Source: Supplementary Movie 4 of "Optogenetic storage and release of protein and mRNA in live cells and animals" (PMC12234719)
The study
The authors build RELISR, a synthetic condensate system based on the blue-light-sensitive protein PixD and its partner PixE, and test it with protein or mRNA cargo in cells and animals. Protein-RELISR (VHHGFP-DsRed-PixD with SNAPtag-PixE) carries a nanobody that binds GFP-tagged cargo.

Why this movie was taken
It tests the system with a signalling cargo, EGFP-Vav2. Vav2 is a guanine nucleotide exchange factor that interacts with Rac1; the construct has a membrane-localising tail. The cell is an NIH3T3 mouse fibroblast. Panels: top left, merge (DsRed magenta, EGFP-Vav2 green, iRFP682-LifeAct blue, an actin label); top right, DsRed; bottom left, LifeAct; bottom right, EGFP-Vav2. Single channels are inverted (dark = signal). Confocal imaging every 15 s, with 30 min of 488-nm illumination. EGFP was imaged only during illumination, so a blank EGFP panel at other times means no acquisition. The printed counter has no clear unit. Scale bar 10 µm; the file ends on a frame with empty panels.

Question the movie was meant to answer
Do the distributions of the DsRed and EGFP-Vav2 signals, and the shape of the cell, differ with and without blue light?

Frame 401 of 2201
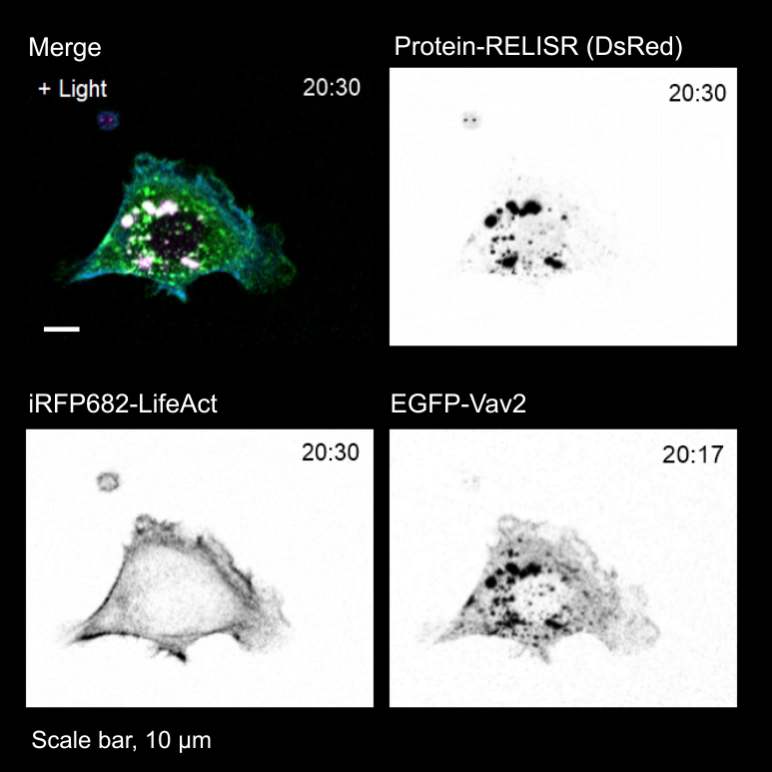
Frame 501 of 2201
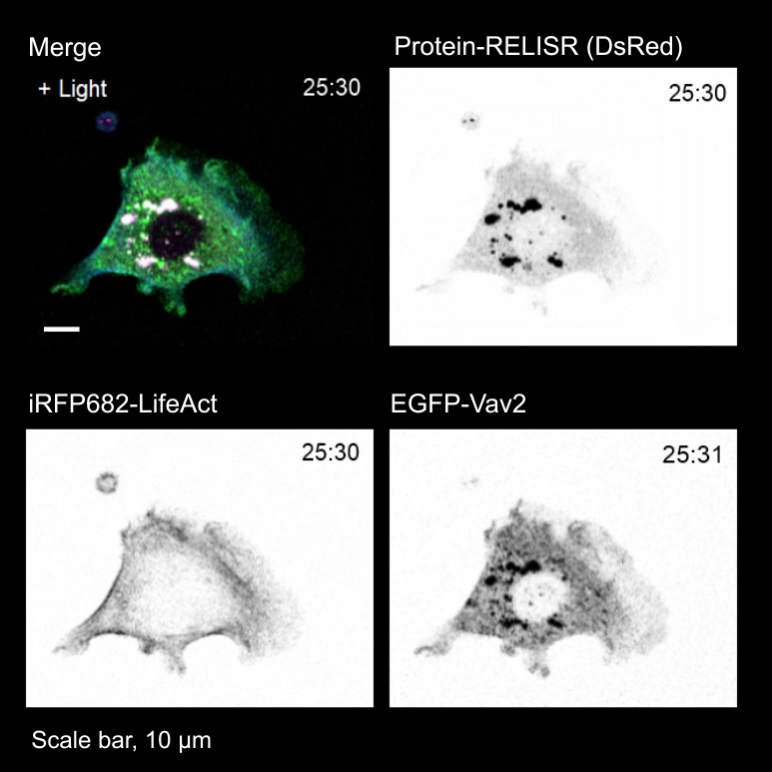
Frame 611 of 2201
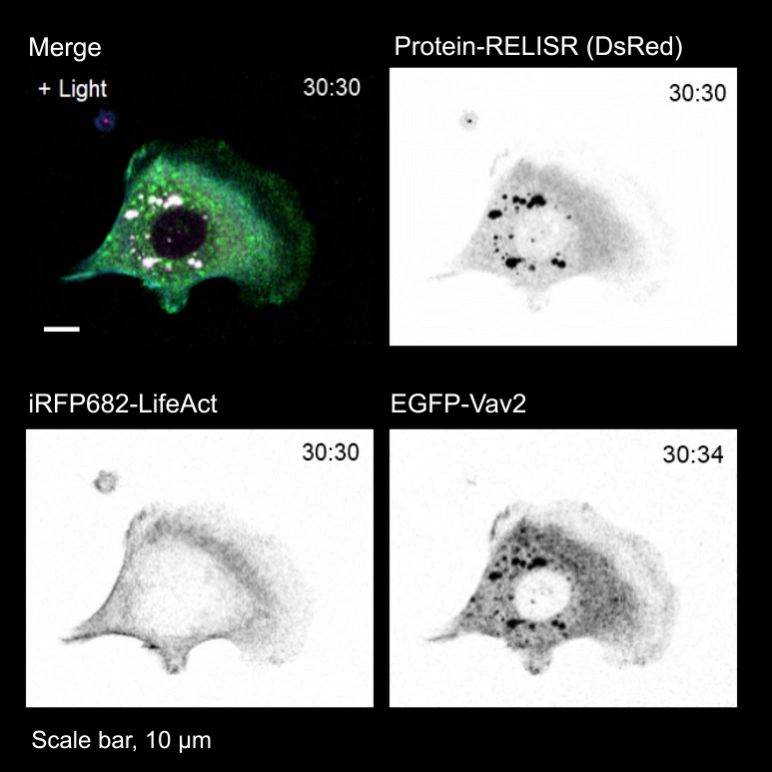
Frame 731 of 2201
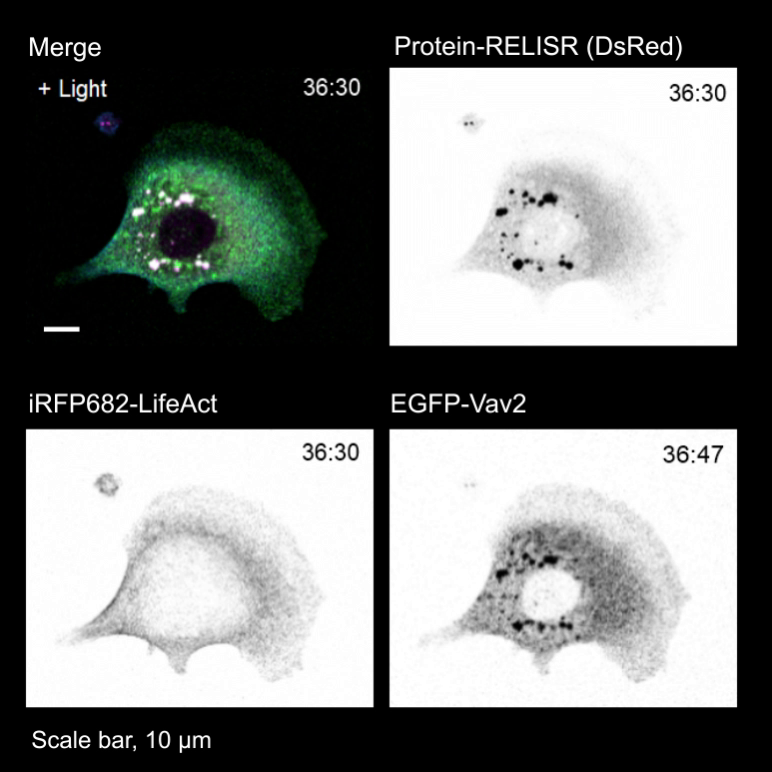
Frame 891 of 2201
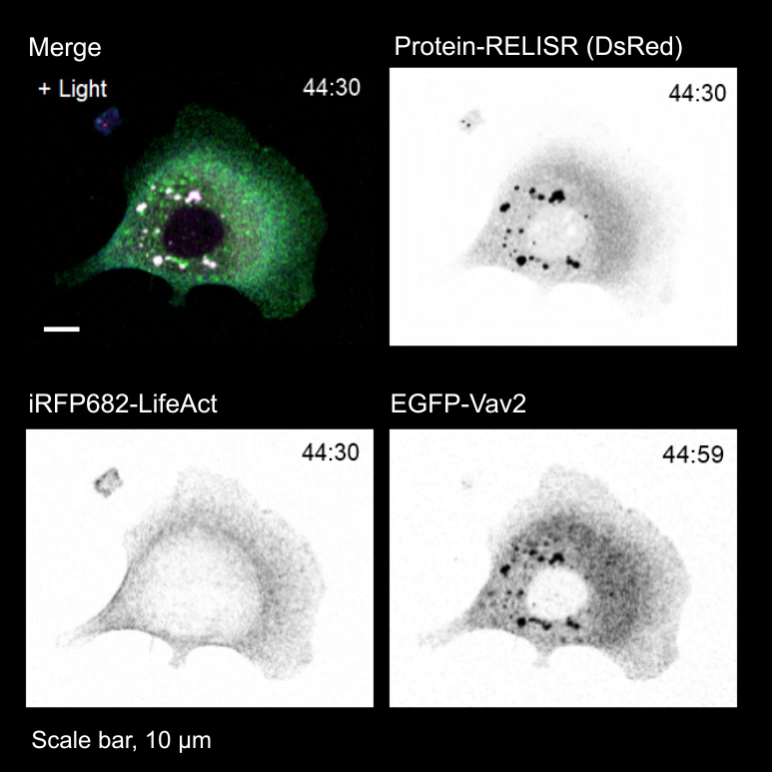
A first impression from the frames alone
Scaffold appears at ruffles only after light and keeps marking them through almost an hour of darkness. Seen: ruffles at 20:30 contain Vav2 and LifeAct but almost no DsRed. DsRed marks ruffles from about 22:00 and still does in darkness, notably the long arc at 1:15:30-1:18:30 and the end ruffles up to 1:46:30. At 1:15:30 the arc is separated from the cell body by a sheet with little DsRed. Established: blue light separates PixD from PixE but is not designed to break the nanobody-GFP bond. Inference: released Vav2 may carry scaffold to the membrane through its tail, leaving a lasting redistribution that darkness does not reverse. RELISR would then relocate a scaffold-cargo complex rather than free the cargo. Folds also concentrate cytoplasm, which now holds dispersed DsRed, so thickness could explain part of it.

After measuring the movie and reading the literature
Dispersed scaffold appears in cell ruffles after light
In the one cell filmed, blue light partly dissolves the storage droplets and red scaffold protein then appears in the cell's edge ruffles and stays visible there through almost an hour of darkness, but the movie cannot show whether it was carried to the membrane on its cargo or simply spread there with the cytoplasm.

The tests that would settle the cause (non-binding nanobody, tail-less Vav2, volume marker, Vav2 readable in darkness) are not in these files. What follows is one cell in one movie.

Seen: the cell begins with most red scaffold in droplets. Its ruffles are rich in actin and, in the first EGFP image, already contain Vav2, but hold little scaffold. Over five minutes of light DsRed in the actin-bright rim goes from about 6 grey levels at 20:30 to 14 at 22:30 and 24 by frame 497. Bleed-through is not the cause, because actin and EGFP were bright in ruffles when DsRed was not. The signal lasts: the fine-scale DsRed-LifeAct slope in the rim was 0.02-0.03 in 7 of 7 pre-light frames and 0.10-0.27 in 15 of 15 dark-phase frames. The arc at 1:15:30 is real, about 1.4 um wide, and separated from the body by a sheet with almost no DsRed.

Inferred: the first reader suggested that Vav2 carries scaffold to the membrane. The simpler alternative is that freed scaffold is cytosolic and ruffles are folds containing cytosol. For it: ruffle and inner DsRed rise together at onset; mean arc brightness is below the body median in 4 of 4 usable frames; and at equal Vav2, ruffles hold less DsRed than the interior in 59 of 59 bins over 12 light frames.

Against it: that deficit already exists at frame 401, when only Vav2 was in ruffles. Increments after 20:30 are similar in ruffles (+18 DsRed, +20 Vav2) and inside (+21, +20). At 28:30 DsRed and Vav2 both peak at the outer edge while LifeAct hardly does. The ruffle/inner DsRed ratio rises to 1.32 by frame 561, as Vav2's does, and ridge DsRed climbs in darkness from 0.36 to about 0.74 of cytosol as the cell retracts. The clipped display also weakens the empty-sheet argument, which holds in 2 of 4 arc frames.

The other four movies cannot decide it; nanobody-free scaffold in Movie 2 reaches a flat edge without a rim peak.

The paper shows scaffold dispersing (Fig. 2), incomplete recovery in darkness, and mentions small clusters re-forming at protrusions in this movie. It draws cargo leaving alone (Fig. 4a) and does not discuss scaffold in ruffles. A reviewer raised persistent nanobody valency, for multimeric cargo.

Verdict: the observation is sound; the mechanism cannot be told. Cytosolic filling is likeliest (about 60%); carriage by Vav2 remains an open minority explanation (about 27-30%).

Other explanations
1. Scaffold rides on membrane-tailed Vav2 through the nanobody bond (first reader's inference): about 30% for a substantial contribution. For: light is not designed to break this bond; fine-scale DsRed in the rim correlates with Vav2 after controlling for LifeAct (0.51-0.68 in 12 of 12 light frames) and not positively with LifeAct after controlling for Vav2 (-0.28 to -0.08); points b, c and d above. Against: shared thickness gives the same correlation, already 0.51 at frame 401; DsRed deficit at matched Vav2; weak DsRed in the sheet.
2. Optical bleed-through or display scaling as the cause: under 5%. Bright LifeAct and Vav2 ruffles lack DsRed before and at light onset; background is stable. Clipping still biases ratios.
3. Small condensates re-formed in ruffles: about 5% for the smooth arc. Puncta do re-form near the front after light, as the paper says, but the arc is continuous and follows the actin fold.

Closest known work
Nearest: PMC12234719 (opened), the source: reports dispersal, cytosolic DsRed rise and partial recovery. Left as new: only the description that dispersed scaffold is visible in ruffles of this one cell and persists there, and the untested question whether cargo leaves bound.
PMC6857592 (opened): GFP-nanobody fusions bind GFP-tagged proteins and can disturb their function; same concern about a nanobody adduct on a GFP cargo, but no light, condensate or ruffles.
PMC7148334 (opened): GFP-enhancer nanobody Kd 24.3 nM for GFPuv by ITC; tight binding in vitro, but identity with this VHHGFP and a dissociation rate were not established.
PMC6406598 (search result only, not opened): LARIAT, light-induced clusters with an anti-GFP nanobody; opposite light logic.

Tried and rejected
Whole-panel mask registration gave false 2-6 px offsets because the DsRed mask is smaller; replaced by panel frames and debris. A first arc profile aligned on body pixels by mistake and was redone; frame 1565 remained contaminated. The simple rim/cytosol ratio in light (DsRed 0.31-0.66, Vav2 0.52-0.84) was not used as proof of exclusion because clipping alone could produce it; matched-Vav2 bins replaced it, and increments were then compared because of the pre-existing Vav2 pool. A claim of a constant ruffle/inner DsRed ratio was narrowed to frames 425-497, because it rose to 1.32 by frame 561. Movie 3 looked as if EGFP filled the soma more than DsRed, but it was not measured and focus may differ.

